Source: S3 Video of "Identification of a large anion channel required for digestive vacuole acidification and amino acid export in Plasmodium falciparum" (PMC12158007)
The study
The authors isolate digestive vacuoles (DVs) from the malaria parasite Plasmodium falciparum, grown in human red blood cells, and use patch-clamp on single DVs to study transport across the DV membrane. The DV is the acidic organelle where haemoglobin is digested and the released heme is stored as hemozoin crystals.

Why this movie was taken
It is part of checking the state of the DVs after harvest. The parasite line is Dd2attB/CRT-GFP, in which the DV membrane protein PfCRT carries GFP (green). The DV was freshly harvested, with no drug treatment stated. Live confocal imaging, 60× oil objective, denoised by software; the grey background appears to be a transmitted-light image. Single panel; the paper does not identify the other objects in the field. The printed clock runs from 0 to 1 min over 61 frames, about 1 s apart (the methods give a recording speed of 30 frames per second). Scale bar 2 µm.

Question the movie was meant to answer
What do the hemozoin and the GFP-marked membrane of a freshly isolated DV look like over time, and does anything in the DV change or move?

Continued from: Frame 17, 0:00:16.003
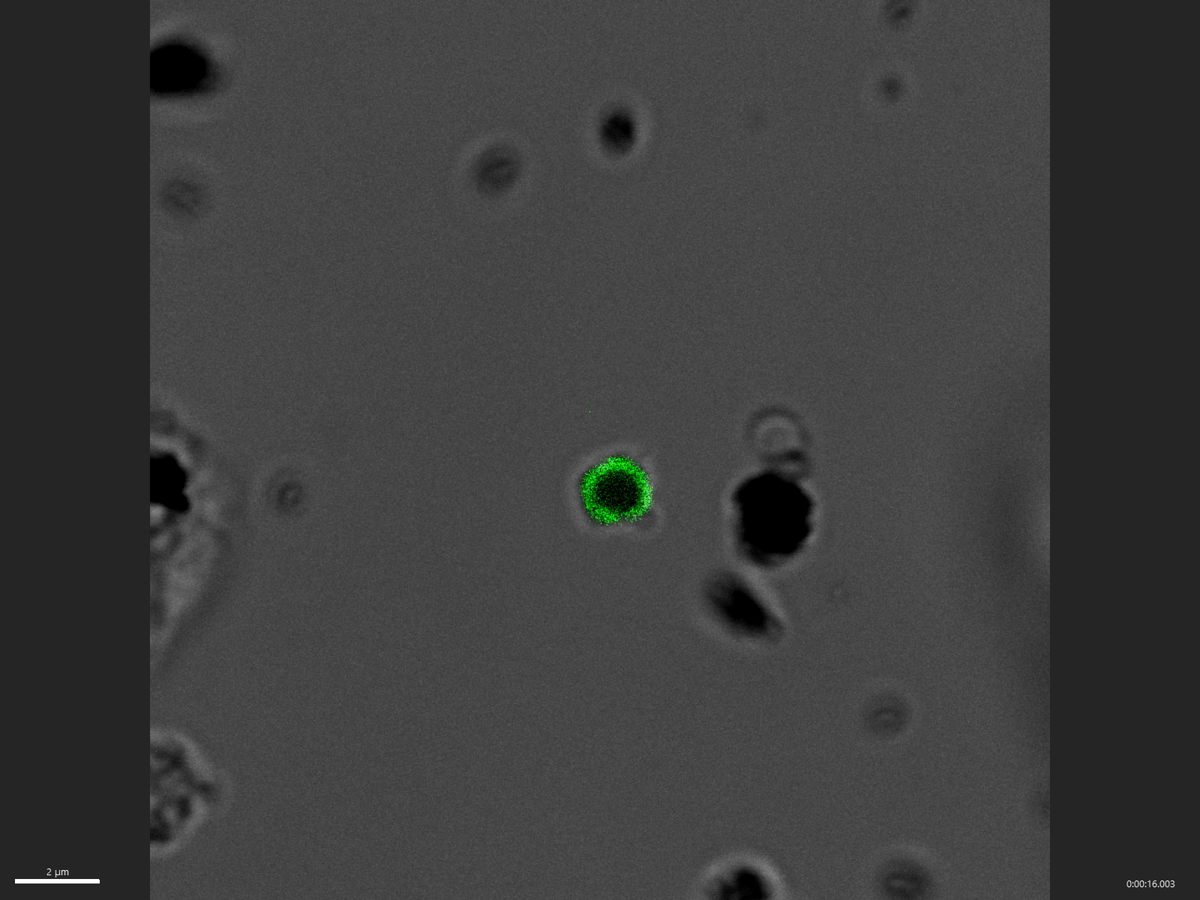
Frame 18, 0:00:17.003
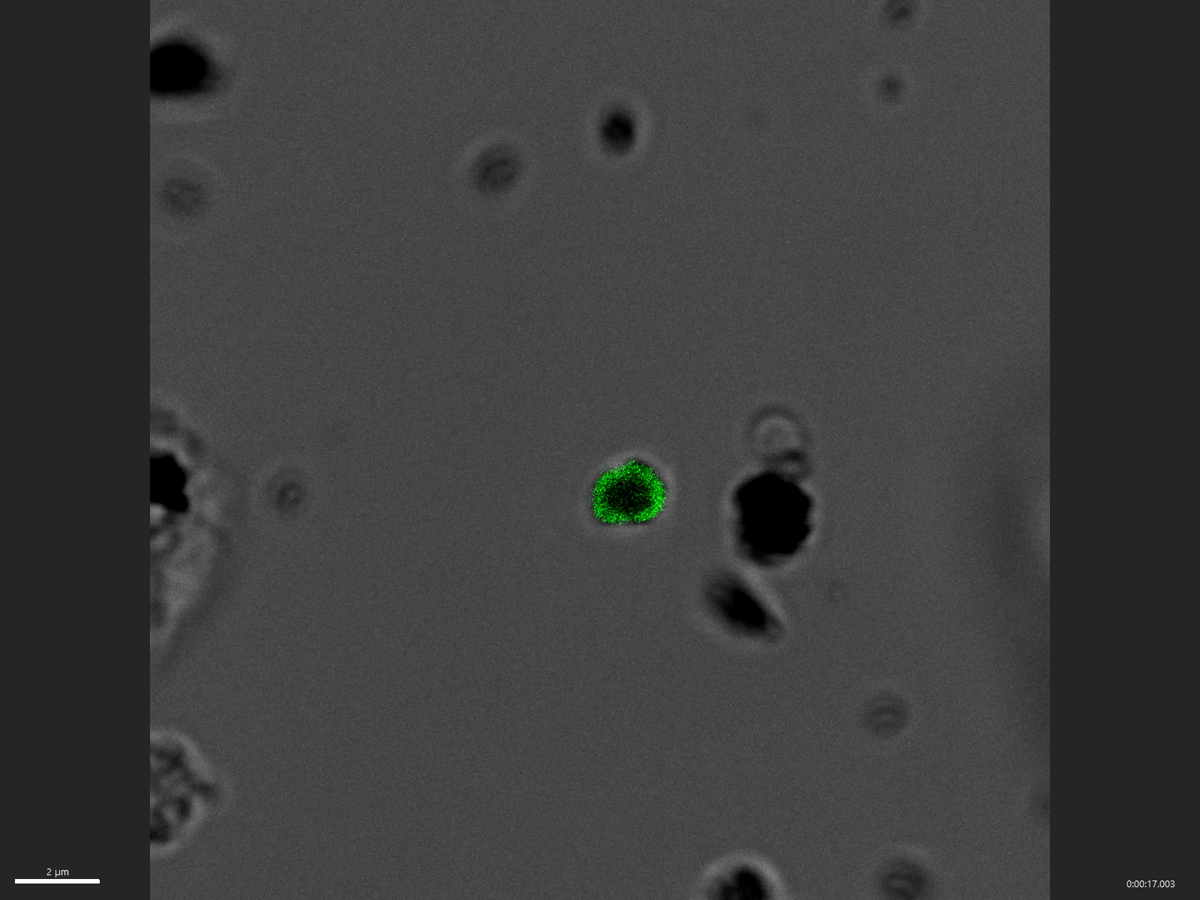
The isolated DV makes its largest one-second move since 6 s, about 0.3 µm toward the large dark neighbour, while the surrounding bodies stay still. This again reverses its last clear swing, and it is still short of free diffusion, so thermal jostling on a loose tether remains enough to explain it.

The section flattens to about 1.8 by 1.5 µm, with a straighter lower edge and a peak and dent on the upper rim. The dent lies where the dark contents have shown one all along, so tilt has probably brought it into the section; damage is less likely. PfCRT-GFP still surrounds the DV, with only a small dip below. The attached bump is no longer distinguishable at this closest approach, as a body rocking it out of focus would produce.

PfCRT-GFP signal spreads inward and makes the centre hazier, yet the dark body in transmitted light does not shrink and now reaches the rim facing the neighbour. The section has probably shifted toward the DV's top or bottom, cutting more membrane obliquely; no crystal loss is seen. The dark body moves with the membrane, and no separate crystal movement is resolved.

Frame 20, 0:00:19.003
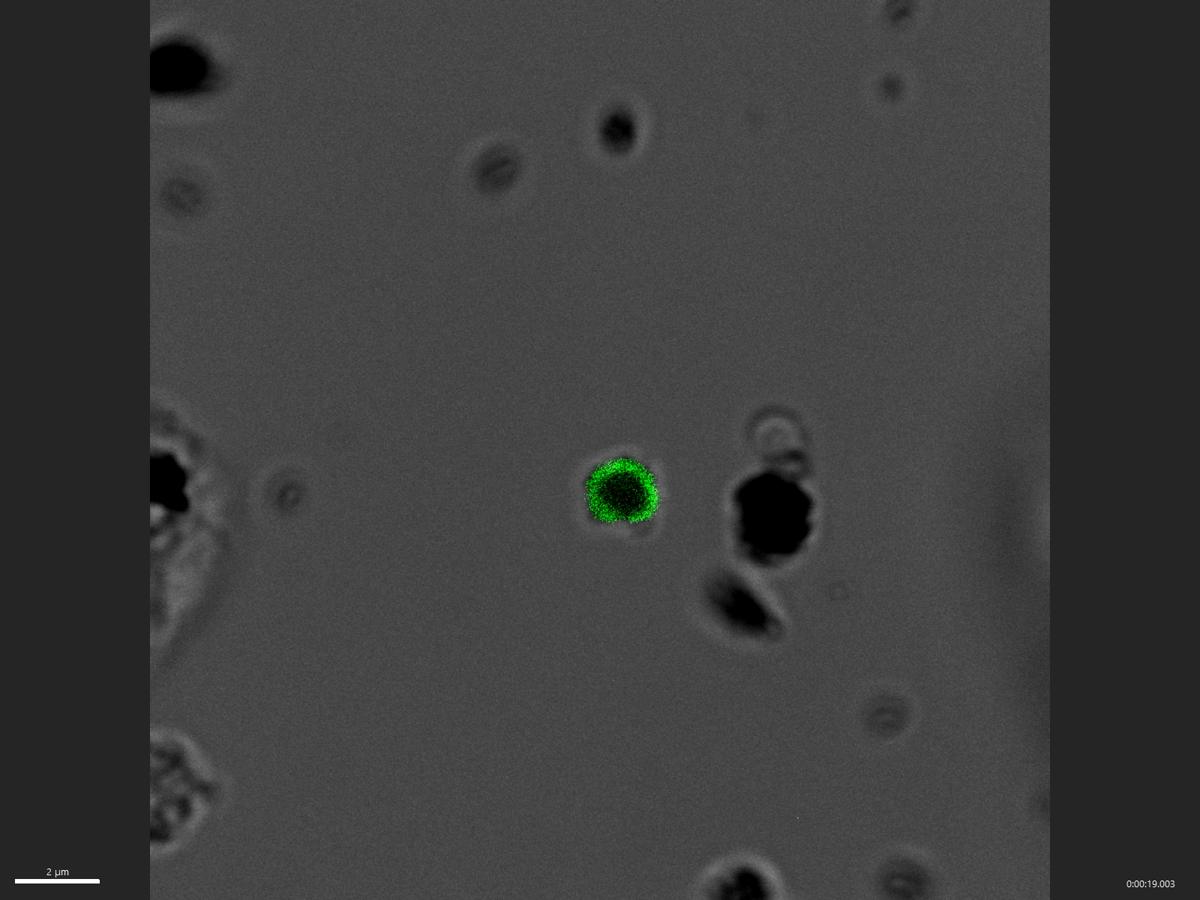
The isolated DV swings back about 0.15 µm away from the large dark neighbour, in two similar small steps, while the surrounding bodies stay still. This undoes about half of its last jump, and again fits thermal jostling on a loose tether.

The centre is once more broad, dark and well bounded, with less PfCRT-GFP signal spreading across it, while the dark body in transmitted light keeps the same area. Recovery within two seconds supports a passing change of section at 17 s and shows no loss of crystals. The core lies closer to the lower rim, but changing tilt could produce that offset, so it does not show crystals moving inside the lumen.

The peak and dent in the PfCRT-GFP outline smooth into a dome, but the dark contents stay dented beneath it, so the irregularity has turned out of the section rather than disappeared. The narrow notch reopens below and the unlabelled bump reappears faintly beside it as the DV moves outward, so it is still attached. The section remains about 1.8 by 1.55 µm, and PfCRT-GFP encloses the rest of it, with no sign of swelling, collapse or spilled contents.

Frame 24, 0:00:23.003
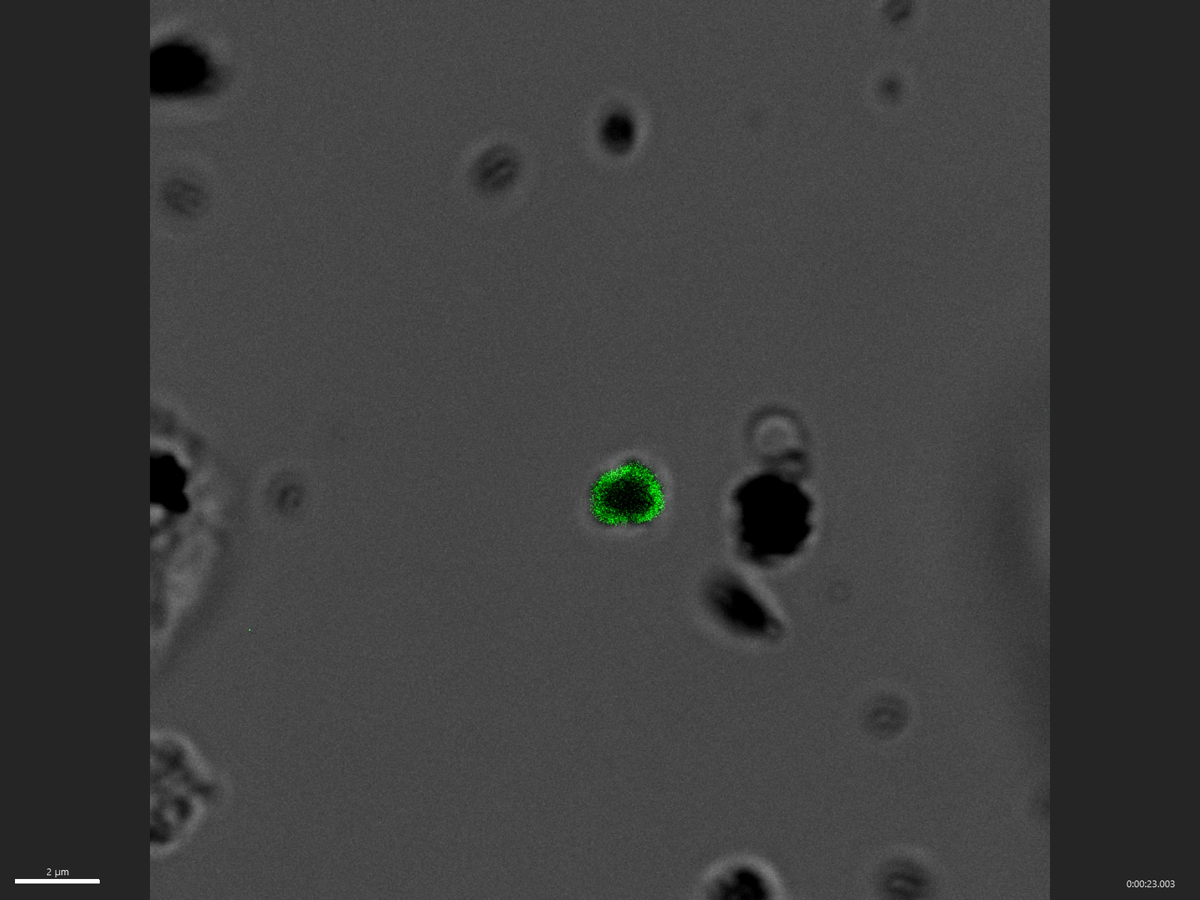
The isolated DV rocks toward the large dark neighbour again, stays nearly still for the first second, shifts about 0.13 µm during the next, then holds that position for two seconds. The other bodies do not move. A pause between small reversals fits a loosely held body jostled by thermal motion.

The upper rim changes from a dome to a slanted shoulder with an off-centre peak. The peak appears with the shift, softens a second later and returns while the DV barely travels. Similar shapes at 10 and 17 s also came as the DV swung this way, so tilt may bring a real surface irregularity into section; flexing or motion during scanning remains possible.

PfCRT-GFP still encloses a section of about 1.75 by 1.55 µm, and the notch shrinks to a shallow dip as the bump fades from view. The presumed hemozoin core becomes more oval with hazier edges, as a changed section would make it. Neither rupture nor separate crystal movement is resolved.

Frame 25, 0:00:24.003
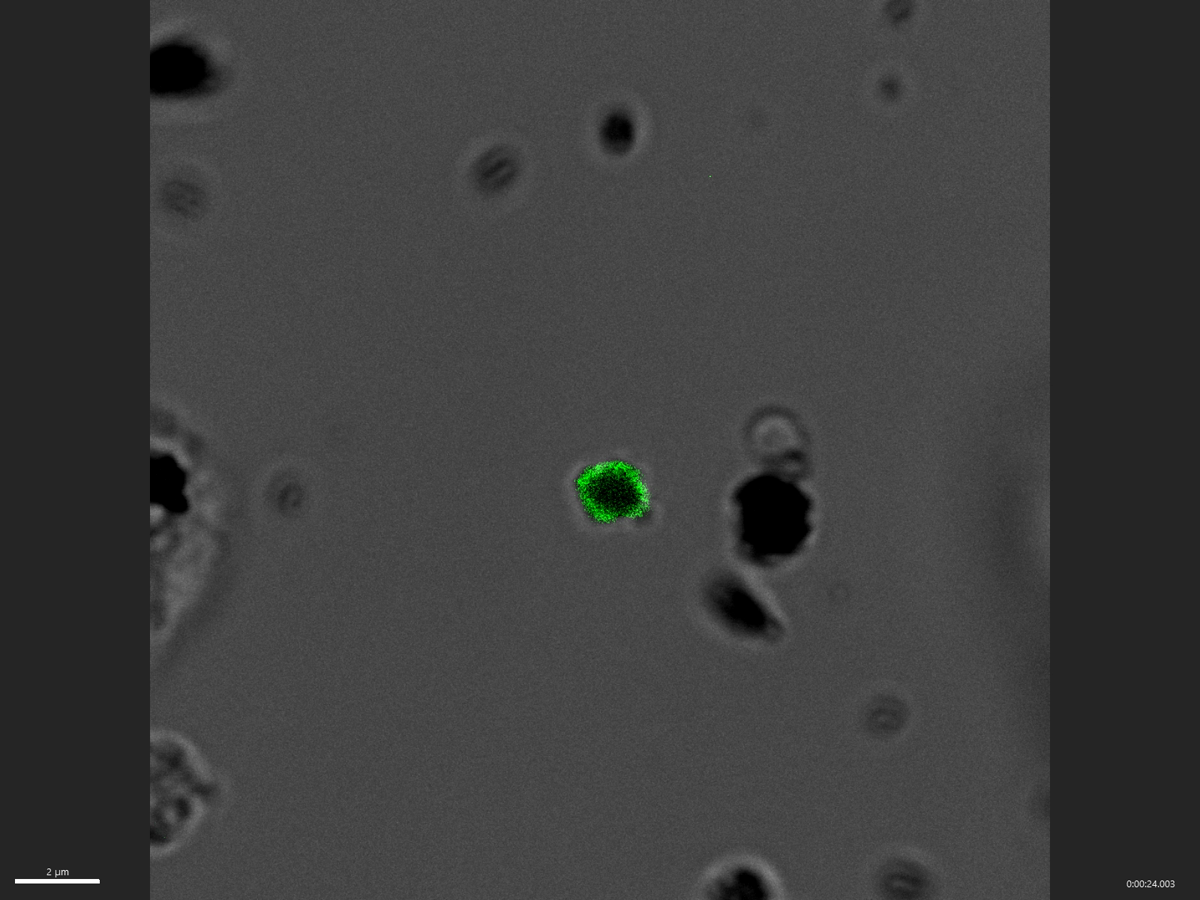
The isolated DV makes its largest one-second move so far, about 0.35 µm away from the large dark neighbour, after holding nearly still for two seconds. The other bodies stay put. The jump undoes its last swing and is still well short of the roughly 1 µm expected from free diffusion, so thermal jostling on a loose tether remains sufficient.

The upper peak disappears as the DV swings away, as it did after 17 s, but a new corner forms on the rim farthest from the neighbour. Angular outlines therefore do not belong only to swings toward the neighbour; tilt, flexing or movement during scanning could each produce them.

The notch reopens and shifts some 15–20° around the rim toward the neighbour, where the bump reappears, so the DV probably turned as well as tilted. PfCRT-GFP borders the rest of a section about 1.75 by 1.45 µm. The presumed hemozoin core broadens again without resolvable movement of its own, and no contents visibly spill from the notch.

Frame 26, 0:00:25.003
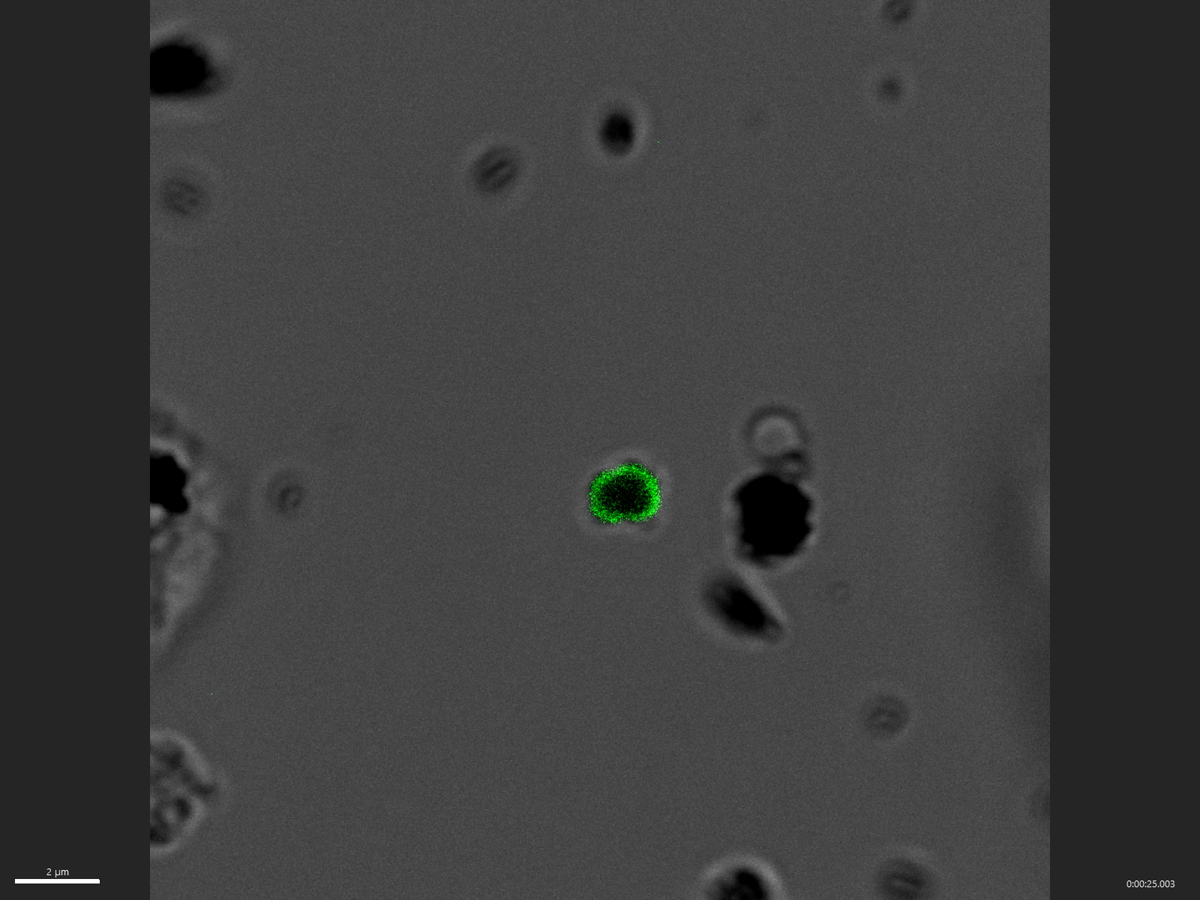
The isolated DV swings straight back, moving about 0.3 µm toward the large dark neighbour and undoing most of the jump it made a second earlier, while the other bodies stay still. Two large, opposite moves in consecutive seconds fit thermal jostling on a loose tether better than directed transport.

The DV probably turns back as well: the notch and the now faint bump both shift roughly 15–20° around the rim, away from the neighbour, reversing their last shift. The far corner disappears and the off-centre upper peak returns, as in earlier swings this way, which supports tilt bringing the same surface irregularity into section; flexing or motion during scanning remains possible.

PfCRT-GFP forms a more even band around a section still about 1.7 by 1.45 µm, and the notch becomes shallower. The presumed hemozoin core looks darker and better bounded, although earlier swings this way made it hazier, so its sharpness does not simply follow direction. No separate crystal movement or rupture is resolved.

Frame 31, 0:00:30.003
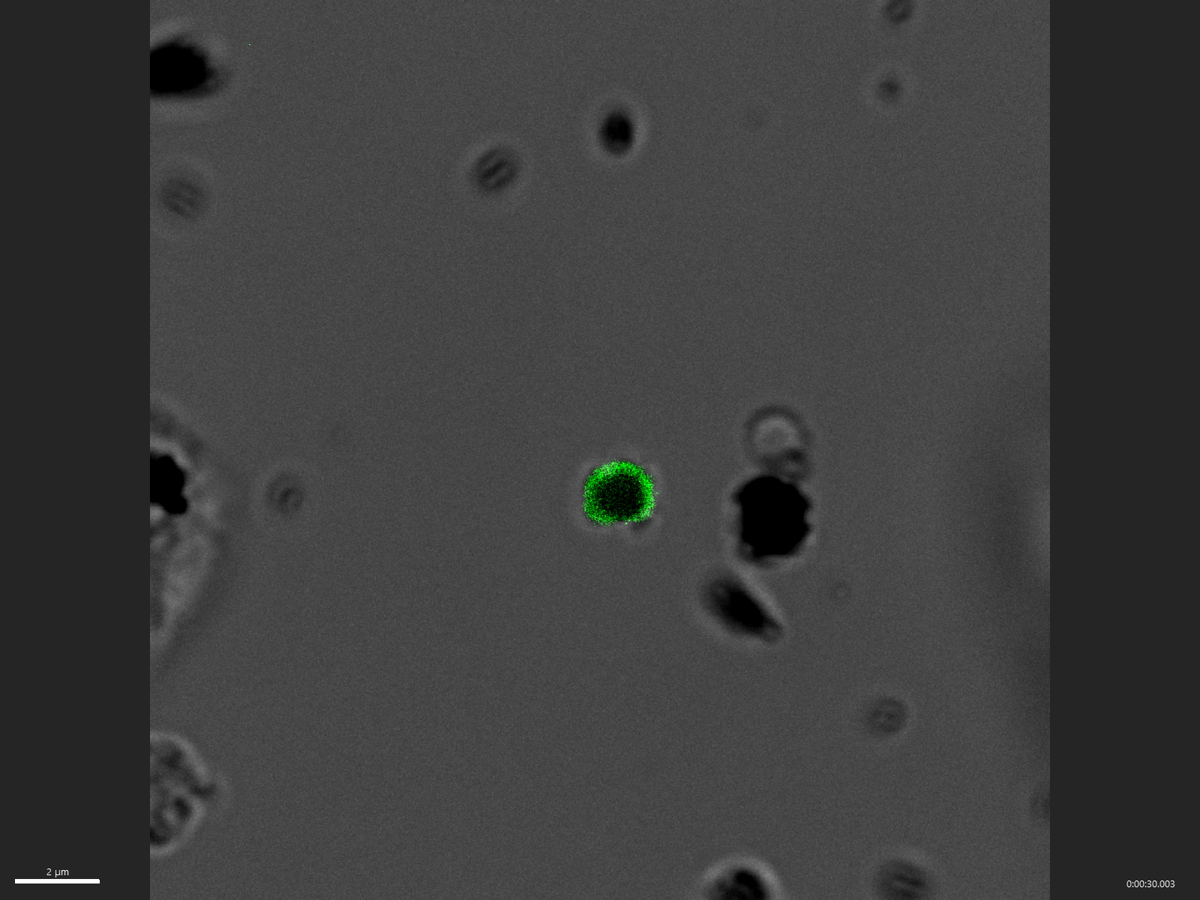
The isolated DV swings outward and then quietens. It moves about 0.16 µm away from the large dark neighbour in the first second, swings about 0.12 µm back toward it at 28 s, then slips out again in two steps of about 0.06 µm, while the other bodies stay still. Smaller, still reversing movements after two large opposite swings fit irregular thermal jostling on a loose tether.

The DV also changes how it sits in the section. Its off-centre upper peak gives way to a dome, and the outline rounds partly, to about 1.8 by 1.55 µm. The bump darkens as the DV moves outward, fades with the inward swing at 28 s and darkens again as it slips out, so even these small movements carry it through focus as rocking would.

PfCRT-GFP now forms a broad upper band but is very thin at the notch, where the presumed hemozoin core nearly meets the edge. An oblique section could make the core look off-centre, so crystal movement is not shown. No contents visibly escape at the notch.

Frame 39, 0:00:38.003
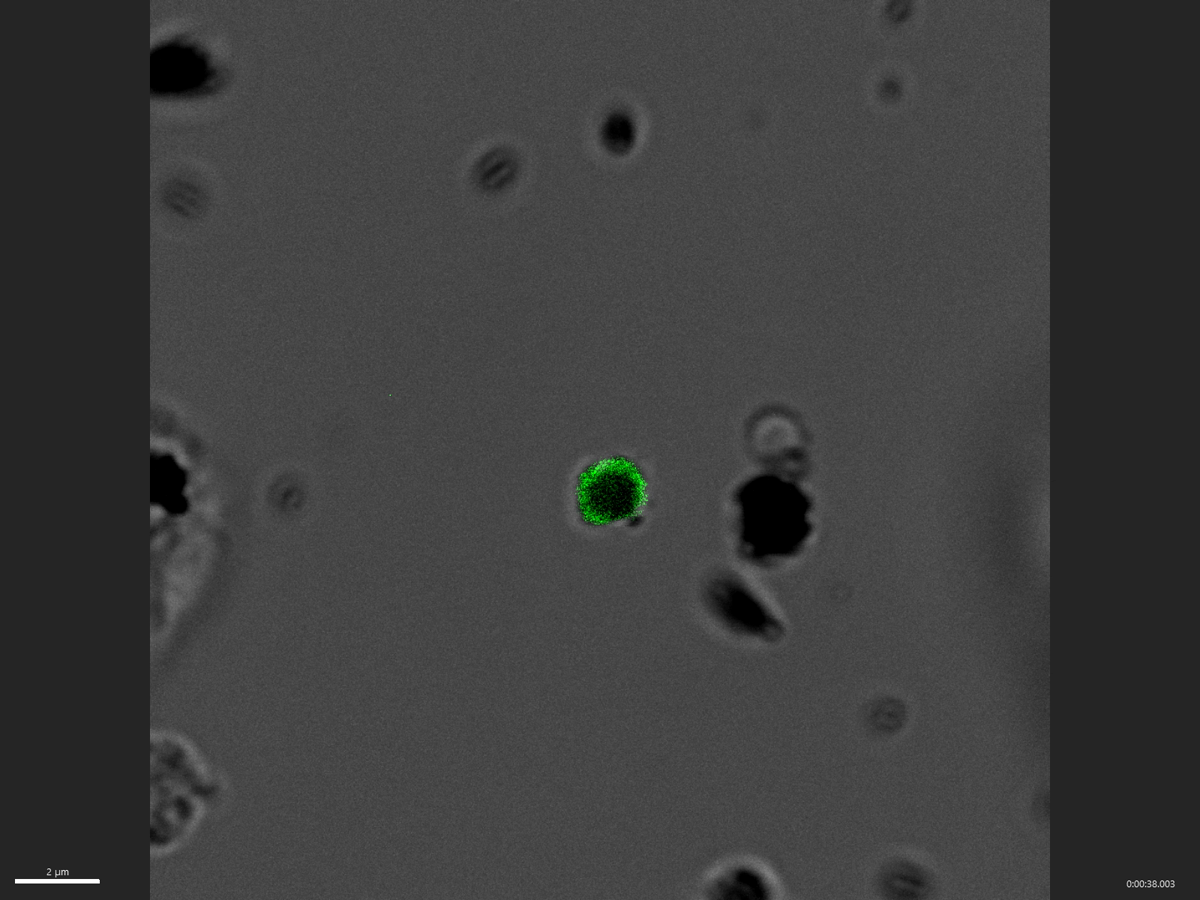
The isolated DV stays in its quieter spell until 33 s, moving less than 0.1 µm each second, then swings away from the large dark neighbour three times. It goes outward by about 0.1–0.15 µm at 34, 36 and 38 s and comes most of the way back at 35 and 37 s, while the other bodies stay still. These reversals still fit thermal jostling on a loose tether. One frame a second is too slow to say whether the swings have a real rhythm.

At all three excursions the section rounds, reaching about 1.7 by 1.65 µm at 36 s. The attached bump is much darker from 34 s on than during the quieter spell, and darkest at 34 and 38 s. It also sharpened on the outward swings at 8, 14 and 24 s. The DV therefore probably rocks about its attachment, carrying the bump through focus.

PfCRT-GFP remains around most of the DV but thin beside the bump, where the edge is flattened. The presumed hemozoin core looks broad and hazy without resolved movement of its own, and no rupture or swelling appears.

